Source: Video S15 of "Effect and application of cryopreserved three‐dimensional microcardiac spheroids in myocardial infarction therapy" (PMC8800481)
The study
The authors make heart muscle cells (cardiomyocytes) from human pluripotent stem cells, select them with the surface protein CD71, and form them into small round aggregates called microcardiac spheroids. They test storing these frozen and injecting them into rat hearts after myocardial infarction.

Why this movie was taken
The file has no descriptive caption. The text cites Videos S14 to S17 with the part on preparing aggregates for injection, where aggregates of about 100 or 200 µm are passed through a 27G syringe. The frames fit that test: the dark pointed object is presumably the needle tip, and the round clusters presumably the cardiomyocyte aggregates. Which aggregate size is shown, and whether they had been frozen, is not stated. It is a single greyscale transmitted-light view with no fluorescent marker, no panels, and no printed clock or scale bar; frame interval and scale are unknown.

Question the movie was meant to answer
What happens to the shape and integrity of the aggregates when they pass through the needle?

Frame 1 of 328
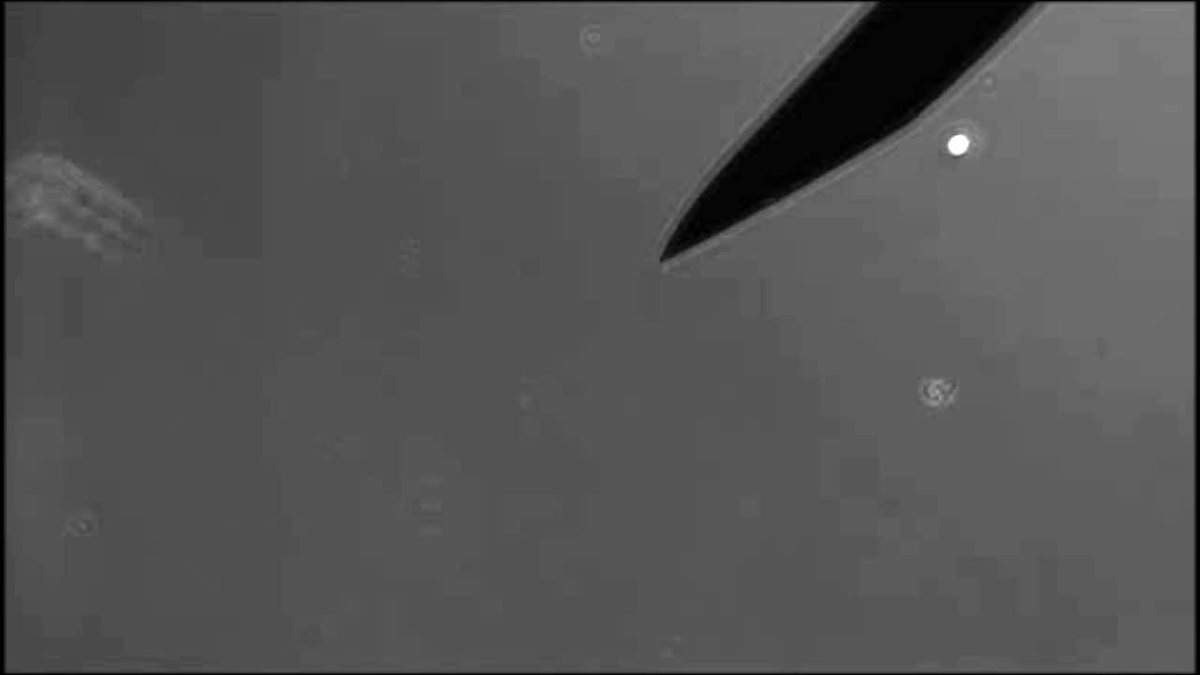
The system is a set of microcardiac spheroids, small tissues of human stem-cell-derived cardiomyocytes. In cardiac tissue generally, N-cadherin junctions and desmosomes bind neighbouring cells and anchor their actin and intermediate filaments, while gap junctions couple them electrically; secreted matrix adds further cohesion. Such an aggregate should behave as a soft, viscoelastic solid, able to deform briefly and recover if its junctions hold.

Injection tests that cohesion. A 27G bore is nominally about 0.2 mm wide, so a 100 µm spheroid should pass with room to spare, whereas a 200 µm one would nearly fill it and be squeezed and sheared against the wall. Failure would release single cells or fragments; survival would deliver compact, rounded tissue. Holding together matters because, in pig hearts, human cardiomyocyte microtissues were retained better than the same tissues dissociated (PMC12208958).

One compact, bright, round body already lies free beside the shaft and is probably an early aggregate, but nothing is caught leaving the needle and the medium beyond its tip is almost empty, so most of the ejection is still to come. The other faint bodies could be loose cells, debris or bubbles, and the streaked patch far from the tip is too blurred to identify. A single round body says little about damage from passage, and transmitted light alone cannot show viability.

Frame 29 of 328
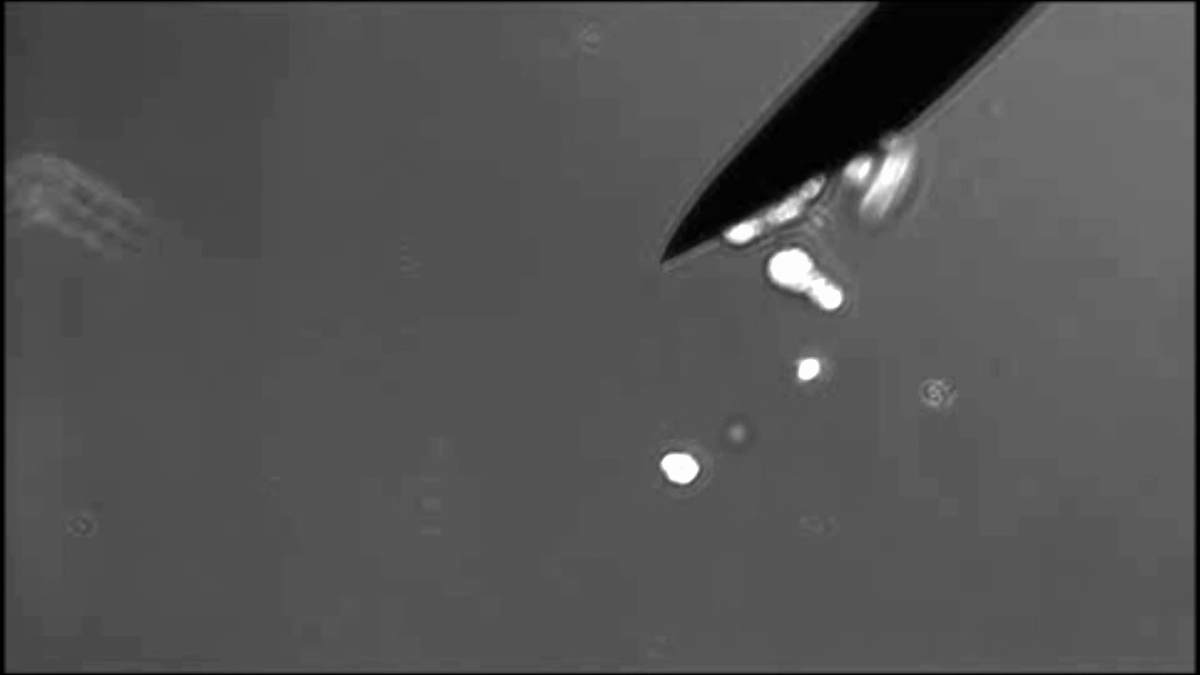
The needle is now delivering aggregates, and the first to emerge hold together as compact bodies. They come in pulses: one bright body drifts slowly beside the bevel until a sudden jet shoots a larger body out of the opening and sweeps the first along, after which both slow down and stay compact. A lobed cluster then hangs almost still at the opening, and a second burst brings out several more. If the shaft is a standard 27G, about 0.41 mm outside, the two free bodies have bright cores roughly 80 and 120 µm across. Rounded tissue can focus light into such cores, so the tissue may be wider, and the cores do not decide between the 100 and 200 µm preparations.

The free bodies stay rounded over several frames, with no obvious cloud of single cells, so their junctions and matrix probably withstood the shear. The small faint body that appears with the jet could be a fragment, a cell or an out-of-focus aggregate. The dumbbell near the bevel may be two spheroids touching or beginning to fuse, or one pinched at a neck; later separation or rounding would help decide. The streaks at the opening are motion blur, not stretched tissue.

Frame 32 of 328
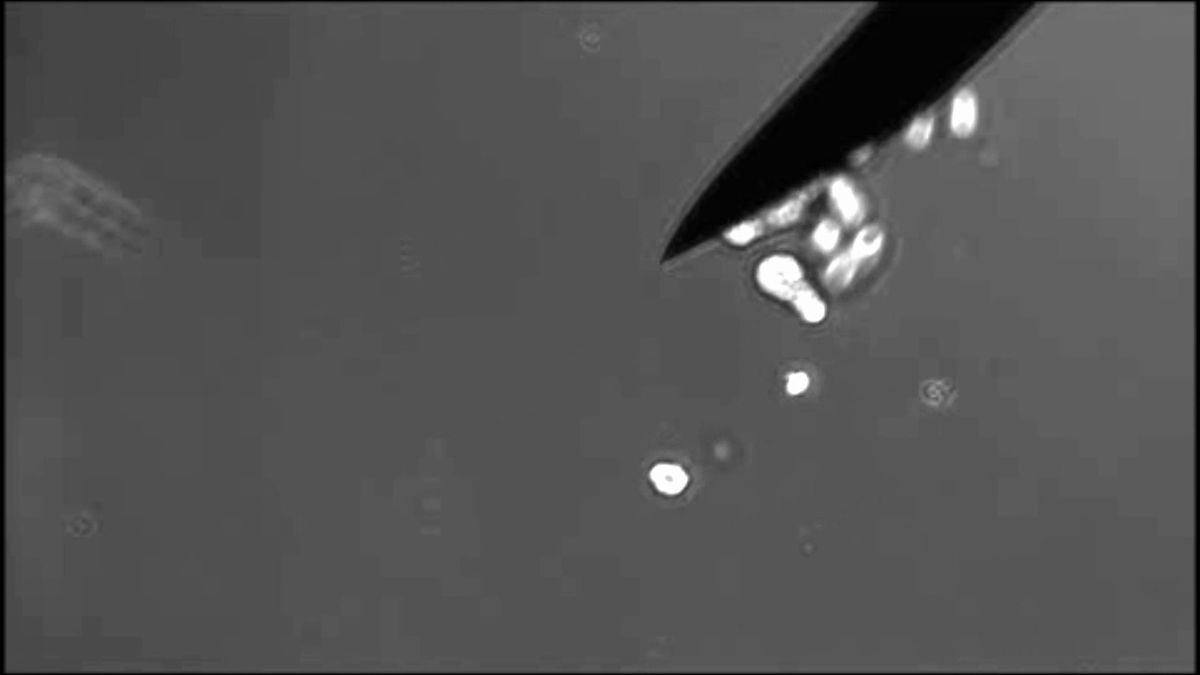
The needle is delivering another group of aggregates, and they too emerge as separate, cohesive bodies. What was a streak at the opening resolves into about four compact bodies, two of them touching; they slow and gather beside the dumbbell, then two more appear farther up the needle. The rounded outlines once motion slows support the earlier reading of motion blur. The renewed elongation is probably blur too, so it gives no measure of how far the tissue deforms or recovers.

The dumbbell drifts as one unit with its neck intact, so its lobes are attached firmly enough to withstand this gentle flow. Spheroid fusion typically takes hours, so a genuine tissue bridge would probably predate ejection; simple sticking or a pinched aggregate remains possible. The earlier free bodies drift on without visibly shedding cells, consistent with intact junctions and matrix, although transmitted light cannot exclude membrane damage or loss of a few cells.

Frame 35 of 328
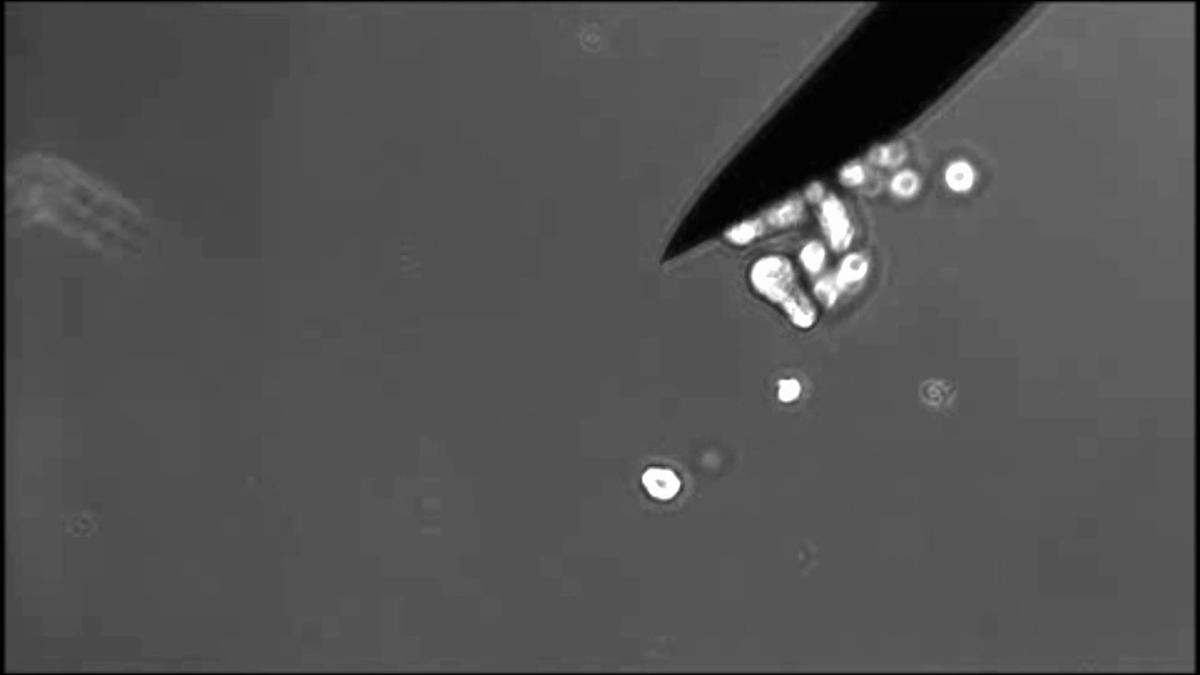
Two of the newest aggregates, elongated while moving fast, appear round as they slow beside the needle. The simplest reading is that they were round all along and only blurred by motion, though very rapid elastic recovery cannot be excluded. They stay separate with smooth edges, as expected if cardiomyocyte junctions and matrix hold. Fainter bodies now show along the needle behind them, probably aggregates out of focus rather than shed cells.

One body in the group by the bevel stays clearly longer than wide even though it has slowed, so blur does not explain every elongated shape, as my last note implied. It could be a spheroid still deformed by passage, one that was never round, or two overlapping.

The dumbbell's neck looks less pinched and its outline more club-like. Fusion is normally far too slow for this, so rotation or a focus change is likelier, with relaxation of a squeezed aggregate possible. Its lobes remain joined, and no single-cell cloud appears.

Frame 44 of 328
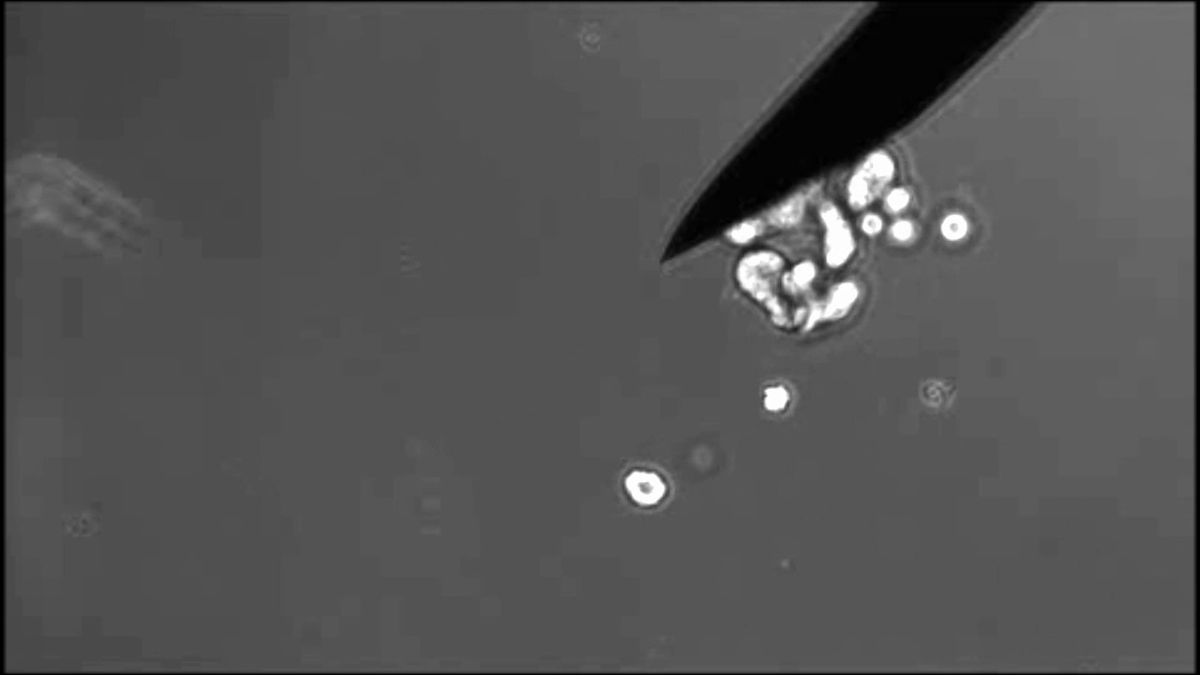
The aggregates near the bevel are collecting into a loose, barely moving clump, while a second group continues to slide away from the needle beside it. In that second group, the faint bodies sharpen into several small round ones and a larger oblong one, supporting out-of-focus aggregates over shed cells.

Two shapes argue against every aggregate being a simple sphere. The long body by the bevel stays elongated although nearly still, roughly 90 by 220 µm by the earlier needle scale. It could be two spheroids already joined, or tissue squeezed in the bore that has not yet recovered. The club-shaped aggregate now looks hooked, its narrow end meeting the tapered end of the neighbouring pair. Contact, bending or overlap could explain this; fusion is unlikely so quickly.

The clump lags behind the sliding group, so it is probably stuck together or to the needle, perhaps through matrix or DNA from damaged cells. No single-cell cloud appears.

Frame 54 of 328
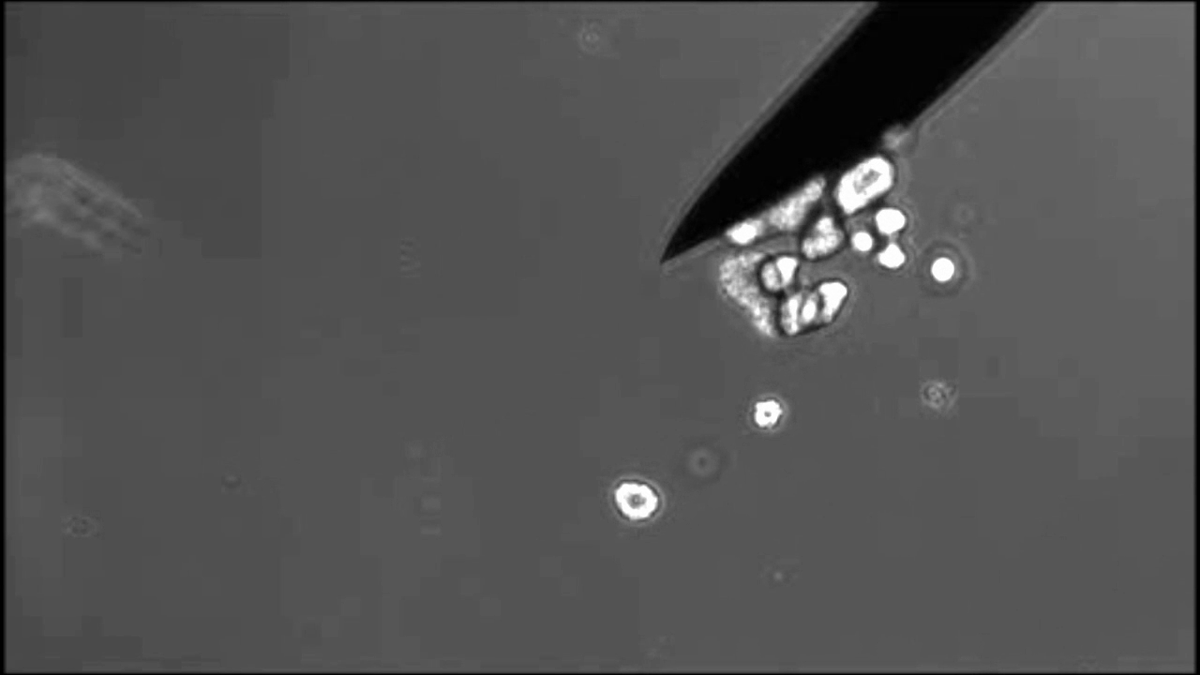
The clump of aggregates by the bevel is slowly rearranging without falling apart. The elongated body shortens steadily and broadens until it is about as wide as it is long. A cohesive tissue squeezed in the bore would recover this way, as its cytoskeleton and stretched junctions pull it back toward a rounder form. But its outline is now angular, and tipping toward the viewer would also foreshorten it, so this is not proof of elastic recovery.

The hooked aggregate turns dimmer and coarsely granular, with a softer outer edge, while its neighbours show sharper internal borders. Tilting or sinking through focus is probably why, with the grains perhaps individual cardiomyocytes; loosening of its surface cells is possible, though none visibly come away. The neighbouring "pair" now shows at least three segments, so touching or overlapping aggregates look likelier than one fused tissue. The isolated aggregates drift slowly and stay compact.

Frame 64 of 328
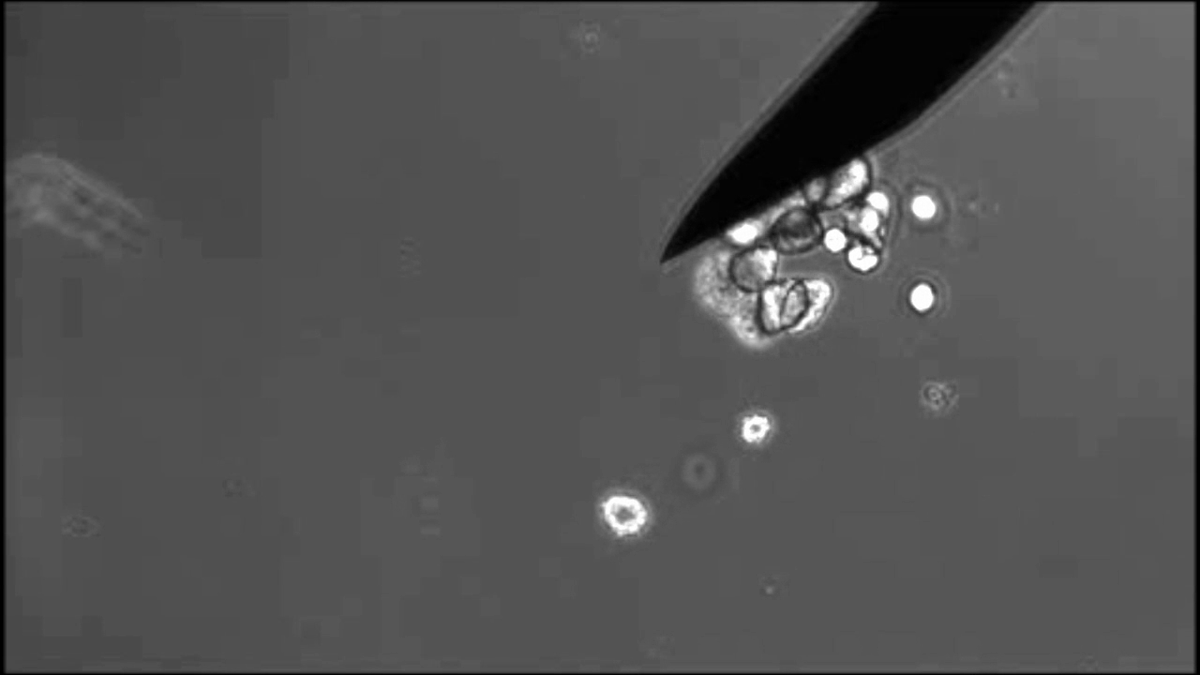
The aggregates at the bevel are packing closer and sliding over one another, yet each keeps its own boundary. This looks like crowding, probably by settling and weak residual flow, with adhesion possibly helping; true fusion would blur those borders as cells intermix, normally over hours. The three-segment body now shows two curved outlines crossing around a lens-shaped middle, so I would revise my last note: it is probably two aggregates overlapping in depth.

The shortened body becomes darker and rounder, with a complete rim. Recovery of squeezed tissue remains possible, but the simultaneous contrast change favours tilting or a focus shift. The granular aggregate spreads wider beneath its neighbours with a soft edge, through defocus or loosened surface cells; none visibly detach.

Another compact aggregate appears from beside the shaft and glides away round, while the small ones nearby gather against the oblong body. The isolated aggregates drift on intact, still without a single-cell cloud.

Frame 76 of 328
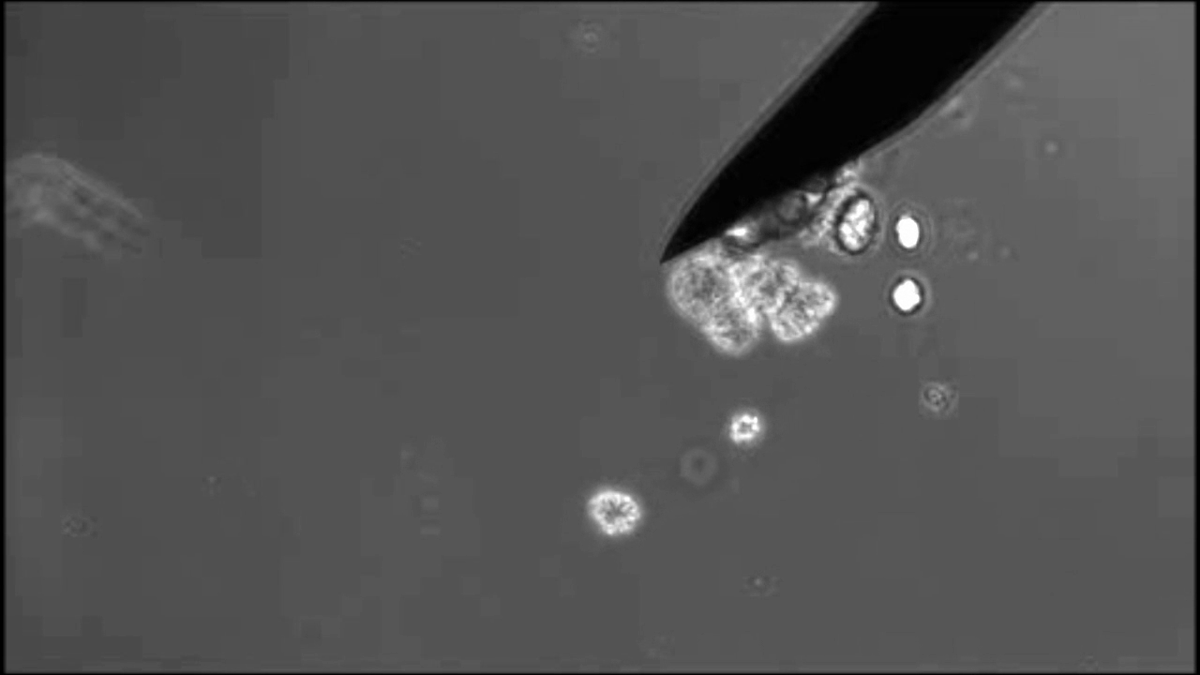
The aggregates are probably settling through the focal plane, and this reveals their cellular texture rather than changing their structure. Those by the bevel lose their dark rims one after another and become broad, granular lobes; the grains are probably individual cardiomyocytes or groups of them. The larger free-drifting aggregate goes from a bright ring to the same grain without breaking up. Because this spreads in sequence and includes an isolated body, it weakens my earlier suggestion that the granular aggregate was loosening at its surface.

The lobes keep clefts between them, so they are touching, not fused. The small bodies beside the shaft come together as an oval over a granular mass, most likely by overlapping in depth; true merging would be unusually fast.

The bright cores probably reflect lensing by rounded tissue, so they understate its size. A few specks near the shaft could be lost cells or debris, but no lobe is visibly dispersing.

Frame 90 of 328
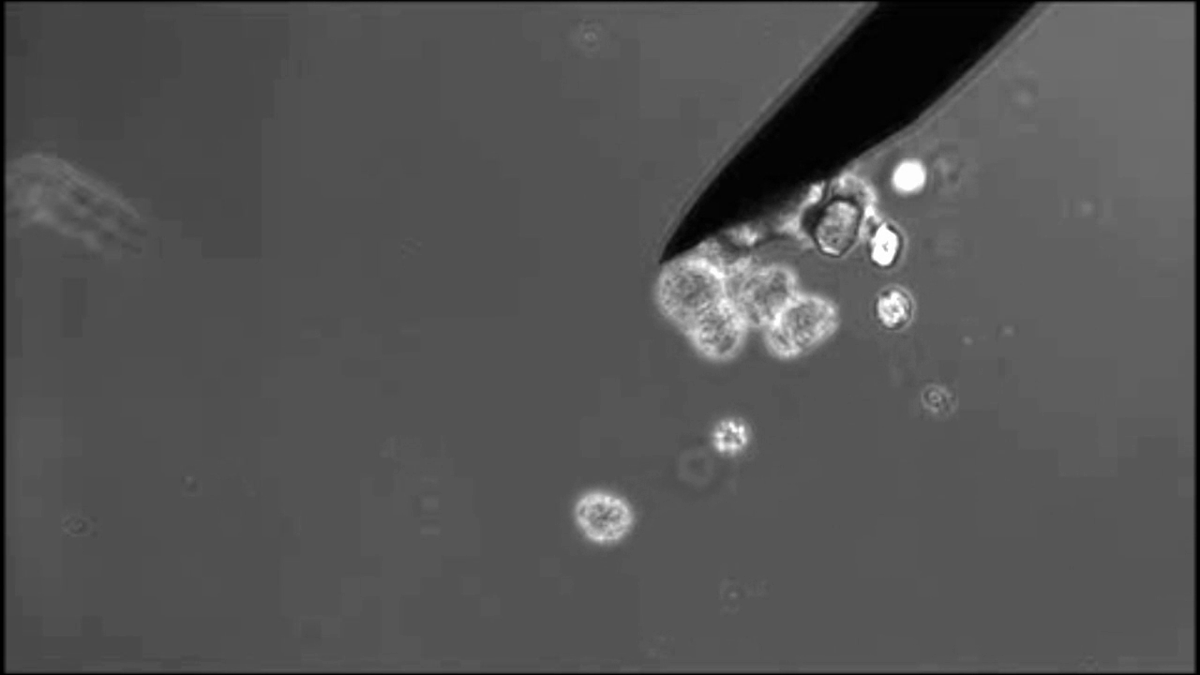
The aggregates seem to keep sinking through focus, and the cell-rich lobes by the bevel come out as distinct, cohesive tissues. About four rounded lobes now have smoother edges and brighter borders where they meet, with little sliding between them, so cardiomyocytes are not visibly mixing across the contacts. This weakens fusion further, and the lobes have probably come to rest against each other or on a surface.

The lower bright aggregate beside the shaft takes on the same internal grain, and the larger drifting one looks rounder and more finely textured. That repeated order fits settling better than damage. The oval by the shaft darkens into one angular, continuous outline, so it may be a single compact aggregate pressed against its neighbours rather than several overlapping, as I suggested.

Late in the interval, another smooth, round aggregate appears beside the shaft, so delivery has probably resumed. It arrives compact, with no visible cloud of single cells.

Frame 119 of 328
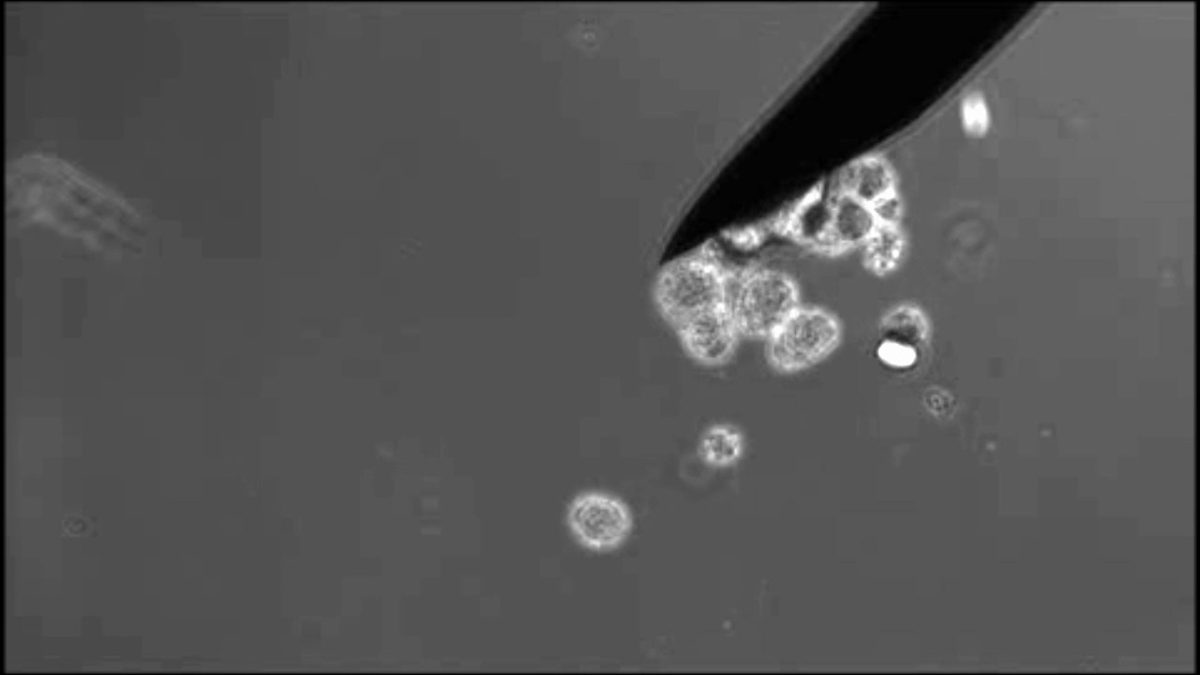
Delivery continues, and the new aggregate meets an earlier one without either breaking up. It slides quickly down from the shaft, overlaps the small grainy aggregate below, then slowly emerges on its far side while the grainy one stays behind. Passing over it in depth and rolling off is likeliest, so their overlap was not fusion. The newcomer now looks flattened, but its bright outline is probably light focused through rounded, overlapping tissue, not a measure of compression.

Beside the shaft, the dark-rimmed oval gives way to several rounded, granular lobes with bright borders, and the small body at their edge follows. This spread of cellular texture again fits settling through focus. It also weakens my last suggestion of one compact aggregate: several packed together now seem likelier.

The bevel group barely moves and keeps its clefts, so its cells are not visibly mixing or dispersing. Another compact body arrives along the shaft at the end; its elongation is probably motion blur.

